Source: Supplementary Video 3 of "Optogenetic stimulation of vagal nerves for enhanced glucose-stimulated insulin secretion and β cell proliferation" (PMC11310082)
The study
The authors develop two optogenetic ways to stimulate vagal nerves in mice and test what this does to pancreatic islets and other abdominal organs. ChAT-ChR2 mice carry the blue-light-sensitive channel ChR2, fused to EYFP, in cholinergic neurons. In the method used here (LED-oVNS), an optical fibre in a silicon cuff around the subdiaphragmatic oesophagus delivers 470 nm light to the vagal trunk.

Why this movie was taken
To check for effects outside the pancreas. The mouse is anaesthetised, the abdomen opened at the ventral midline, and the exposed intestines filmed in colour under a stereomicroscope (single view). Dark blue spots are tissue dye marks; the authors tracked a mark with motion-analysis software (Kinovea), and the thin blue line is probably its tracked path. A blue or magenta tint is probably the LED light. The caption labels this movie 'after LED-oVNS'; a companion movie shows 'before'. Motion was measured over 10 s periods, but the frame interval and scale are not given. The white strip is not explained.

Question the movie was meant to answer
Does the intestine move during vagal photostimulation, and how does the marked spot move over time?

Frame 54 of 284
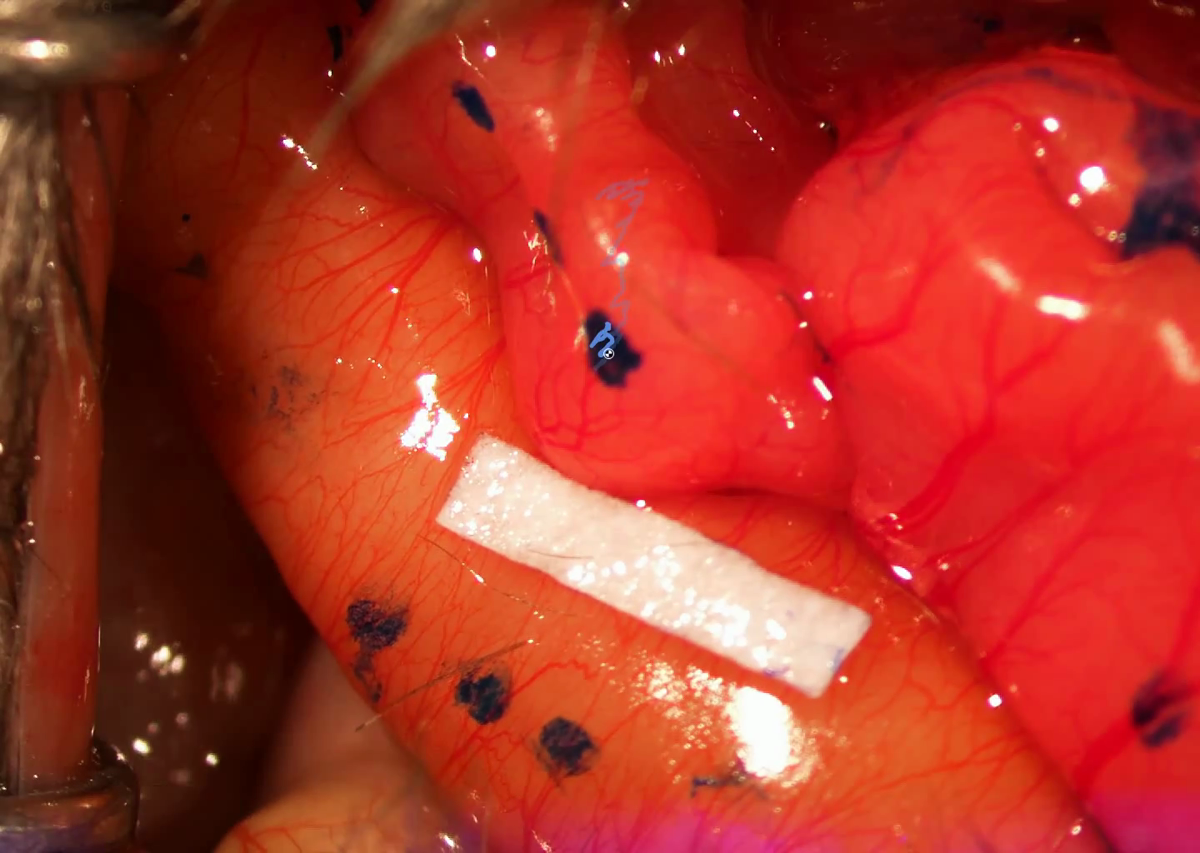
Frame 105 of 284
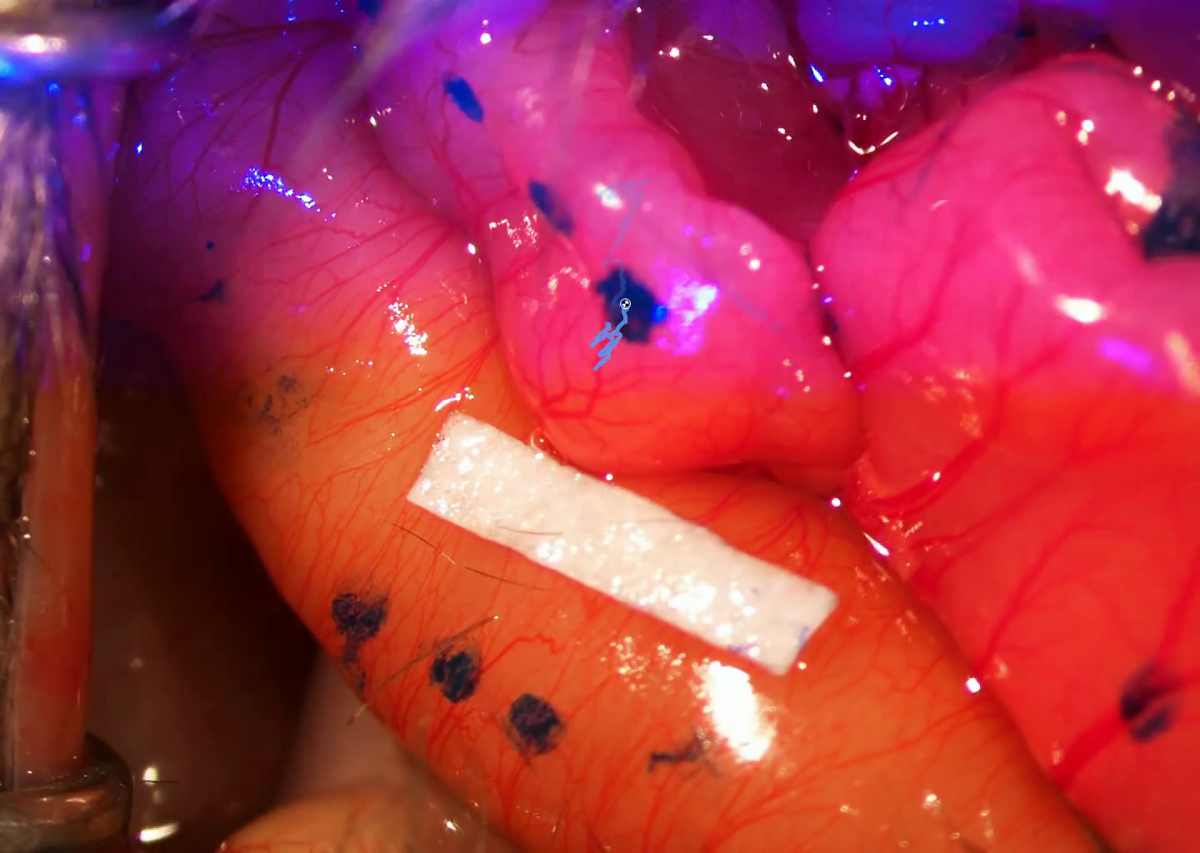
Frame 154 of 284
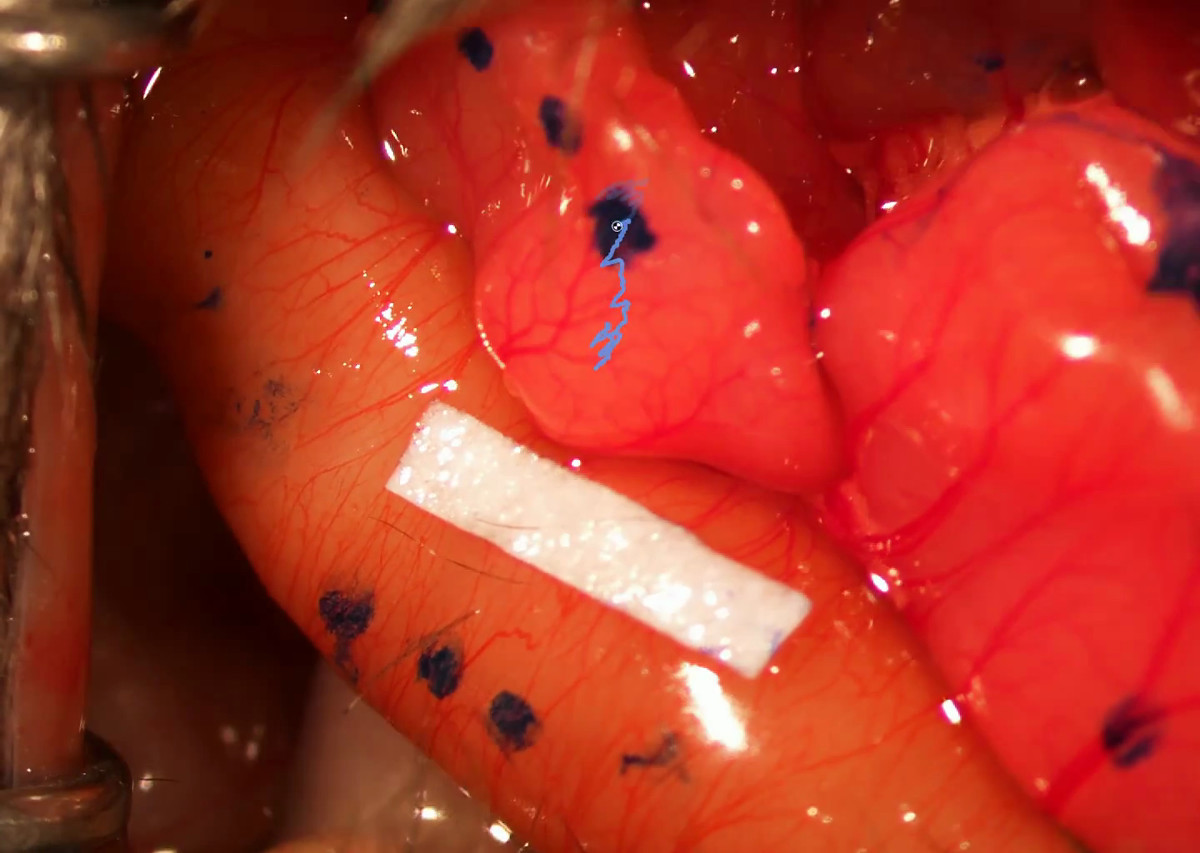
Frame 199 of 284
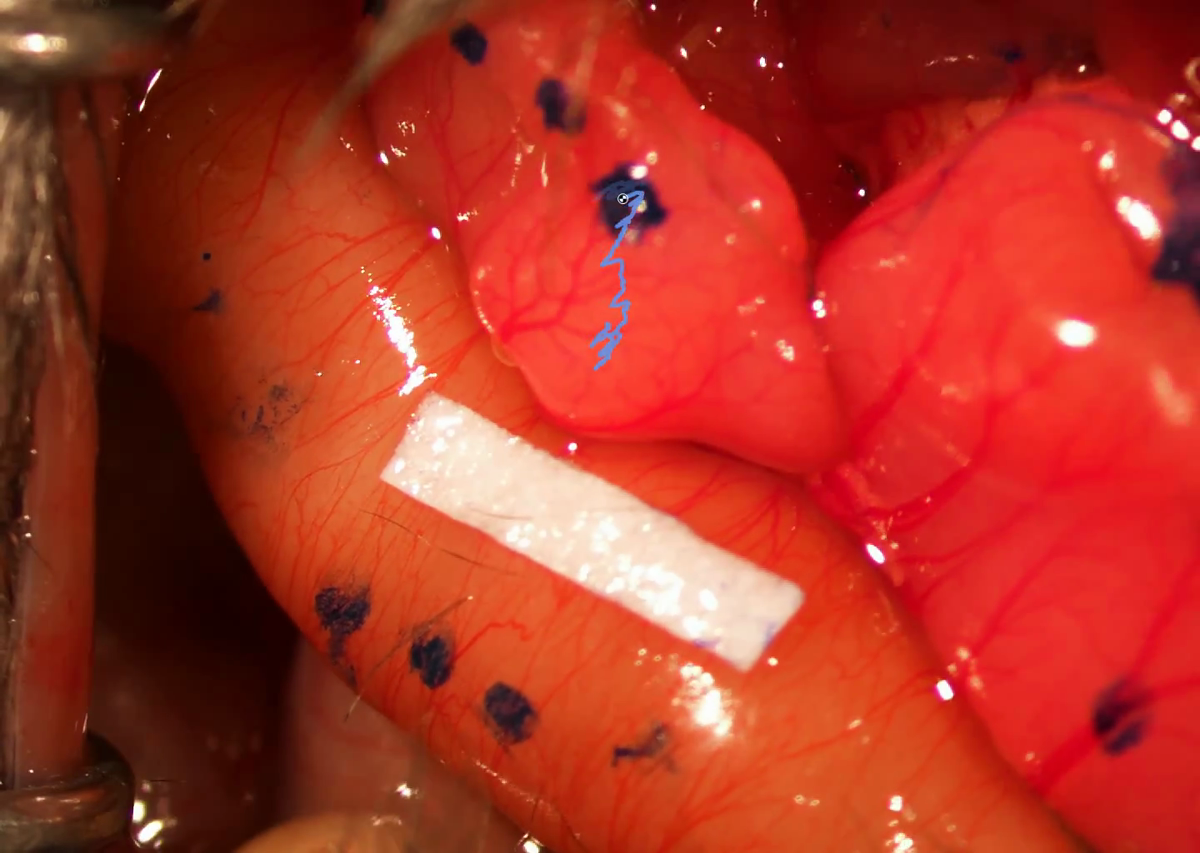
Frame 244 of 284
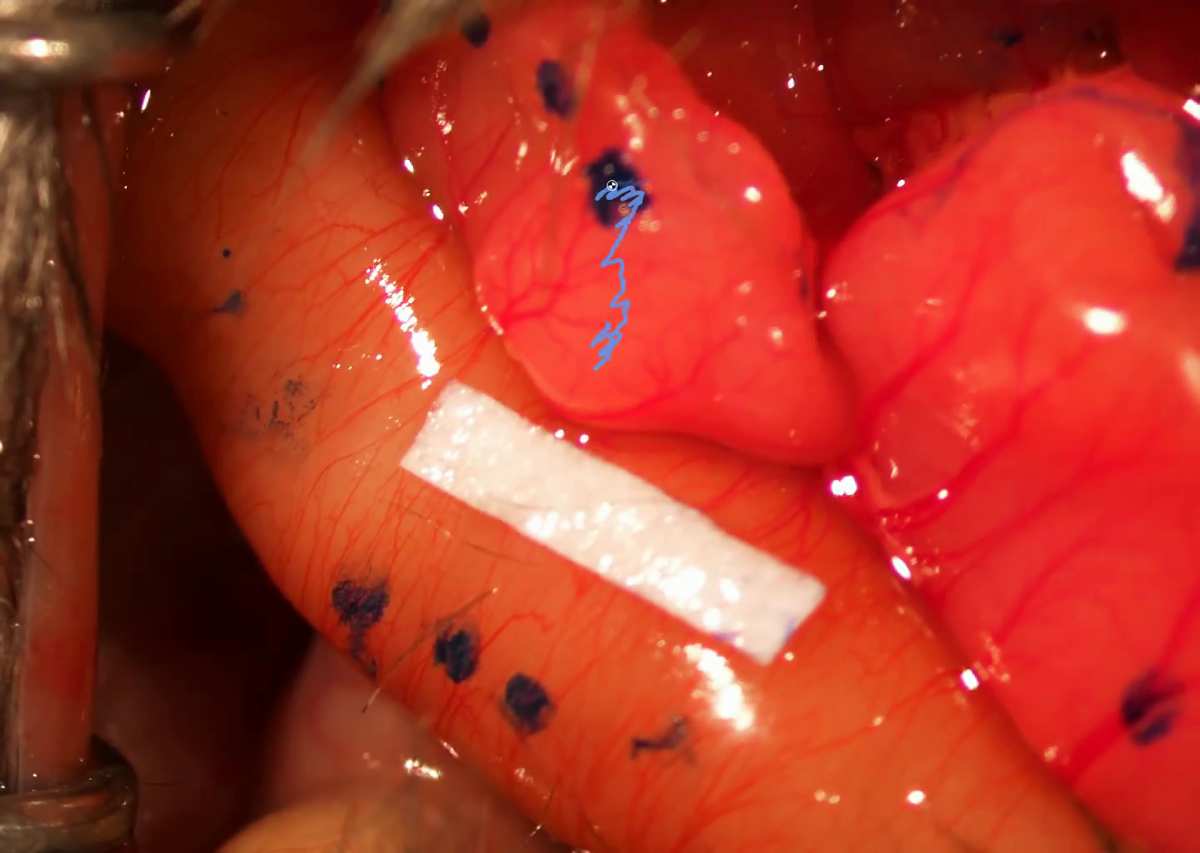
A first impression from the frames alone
Graded axial convergence of the wide loop, strongest at its shoulder. The bird-shaped shoulder mark moves down while the upper mark of the lower row moves up, so the wall between them converges. Their spacing is nearly unchanged to about frame 73, then falls by roughly 15-18% by frames 219-244. The shoulder half (bird to diffuse mark) loses about a quarter of its apparent length, the lower half only about a tenth. Opposite motion of two points on one loop cannot be camera drift or whole-loop translation. The gradient could reflect stronger longitudinal tone near the flexure, a contraction spreading from it, or a shoulder curving away from the lens. The notes did not measure this region.

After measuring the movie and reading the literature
Light-stimulated mouse gut loop shortens along its length
In one movie of one mouse, a stretch of gut wall shortened by roughly 10-20% along its length about one and a half seconds after light pulses began, but a neighbouring loop moved at the same moment, and the end that shortened most had also shortened on its own before the light.

One movie, one animal and one light onset cannot establish cause. No vagotomy, drug block, ChR2-negative, light-shielded or repeat movie exists here. A test for passive pulling also came out against a clean reading: the neighbouring red loop turns upward at frame 68 (63-74), when the wall begins to shorten at 64 (60-68).

What is seen is solid. Marks on the wide loop draw together after pulses begin at frame 24. The shoulder mark moves down, the upper lower-row mark up, and their spacing falls from 392 to about 325 px, or 17%. Four of four neighbouring pairs from bird to U3 shorten; the pair beyond the shoulder does not. Backward tracking closes within 2.2 px. The observation holds with two corrections: shoulder spacing first lengthens about 7%, and the lower half loses about 15%, not a tenth.

Below the shoulder this is probably true shortening. A rigid strip on the same loop changes projected length by only 1-3%. One dye mark, U2, narrows 12-14% along the loop at constant width, though U3 does not. Inner and outer sides both shorten. Transverse width changes little: dips to 0.92-0.96 in six of eight bins, mostly recovering. Longitudinal muscle is the natural candidate, but active contraction and passive compaction remain hard to separate. I put active shortening at about 55%, passive compaction at 30%.

The no-light movie corrects the proposed gradient. The shoulder pair already falls 23% there, against 28% with light; the three lower pairs fall 4% without light and 13-23% with it. Relative to no-light medians, late lengths are 0.86 at the shoulder, 0.84 below it and 0.82 at U1-U2. The change accompanying light is engagement of the lower loop, not a peak at the shoulder. Nor does it spread in order from the flexure: U1-U2 and shoulder both break at frame 64, the segment between at 71, U2-U3 at 96. At 5 Hz, onset is about 1.3-1.6 s after the first flash.

NIR movies stay within 4%, at another site and by another method. The paper reports enhanced motility from one mark's path and maximum distance, with no wall strain in figures or supplements opened. Patchy longitudinal contraction is known in rat duodenum. Blue light also reaches gut whose ganglia carry the channel, so direct enteric activation rivals vagal drive. This is a modest addition to a reported effect.

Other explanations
A. Passive compaction or slackening as the red loop and its mesentery move (about 30%). For: simultaneous onset, 68 v 64; the red mark travels from y about 358 to 188; detrended correlation with red-loop height in frames 60-150 is -0.67 (bird-diffuse), -0.38 (diffuse-U1), -0.71 (U1-U2) and +0.63 (U2-U3); before light, shoulder spacing also correlates with red-loop height (r 0.59). Against: no consistent sign (after frame 150: -0.01, +0.58, +0.48, -0.23), and U1-U2 is at its plateau by about frame 125-146 while the red loop rises a further 80 px.
B. Apparent shortening from tilt or curvature (about 10% as main cause below the shoulder; about 30% as a contributor at the shoulder). Against: strip length and U2 shape. For, at the shoulder: no ruler; transverse stretch 1.09-1.20 at the end, though grid points there are unreliable.
C. Spontaneous contraction coinciding with light (about 5% for the lower loop). The no-light 10 s gives no lower-loop fall above 4%, but is only one interval. For the shoulder this cannot be excluded.
D. Drift, zoom or tracking error (under 1%): closure 0.3-2.2 px.
Separate questions, given active shortening:
E. Graded contraction spreading from the flexure (about 10%). For: largest raw loss at the shoulder; U2-U3 latest. Against: U1-U2 and shoulder break together (64), the segment between at 71; late lengths relative to no-light medians are 0.86 shoulder, 0.84 diffuse-U1, 0.82 U1-U2, 0.90 U2-U3, so no shoulder peak.
F. Stray blue light exciting ChR2 enteric neurons rather than vagal fibres (about 30%). For: flashes light the whole exposed gut (task montage); YFP-positive ganglia in stomach, duodenum, jejunum, ileum. Untested.

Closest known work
PMC11310082 (opened): same movie; reports displacement of one mark. Left as new: spacing between marks on a second loop, with no-light comparison.
PMC5900429 (opened, passages; nearest for the kind of motion): review of strain maps, including longitudinal contractions in stationary domains of rat duodenum that can be out of phase, citing Lentle 2012 (original not opened). Same: patchy longitudinal strain. Differs: no vagal or light trigger in passages read.
PMC10703907 (opened, passages): mouse small intestine, longitudinal and circular contraction tracked with pressure. Differs: no nerve stimulation in passages read.
Seen only as search abstracts: PMC8039938 (light on ChR2 smooth muscle, stomach); PMC5357897 (electrical vagal stimulation, mouse stomach responses); PMC7878862 (light on cholinergic fibres to pancreas).
Left as new: only the light-train-associated axial shortening of this one loop, its timing and patchiness.

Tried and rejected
'Strongest at the shoulder' as a stimulus effect: the no-light movie shows a 23% fall there v 28% with light. Spread from the flexure: not supported by breakpoints. Using timing to exclude passive pull by the red loop: failed, onsets overlap. Claim of no circular narrowing: softened, dips to 0.92-0.96 in 6 of 8 bins. Strip fits in a check included bad masks (width over 150 px); redone with a width filter. Retractor tracking jumped about 30 px near frame 65, so it was not used as reference. Shoulder grid points cluster or slide late, so dye-mark distances are preferred there. The no-light movie's first three axial bins also fall, to 0.88-0.89 at minimum, which counts against a stimulus-specific shoulder effect. Bird-diffuse at frame 1 of that movie was 167 px with less exact seeds and 159 px with better ones. The oscillations cover at most about two cycles in one movie; no period is claimed. Literature searches found no direct match, limited to PMC titles and abstracts.

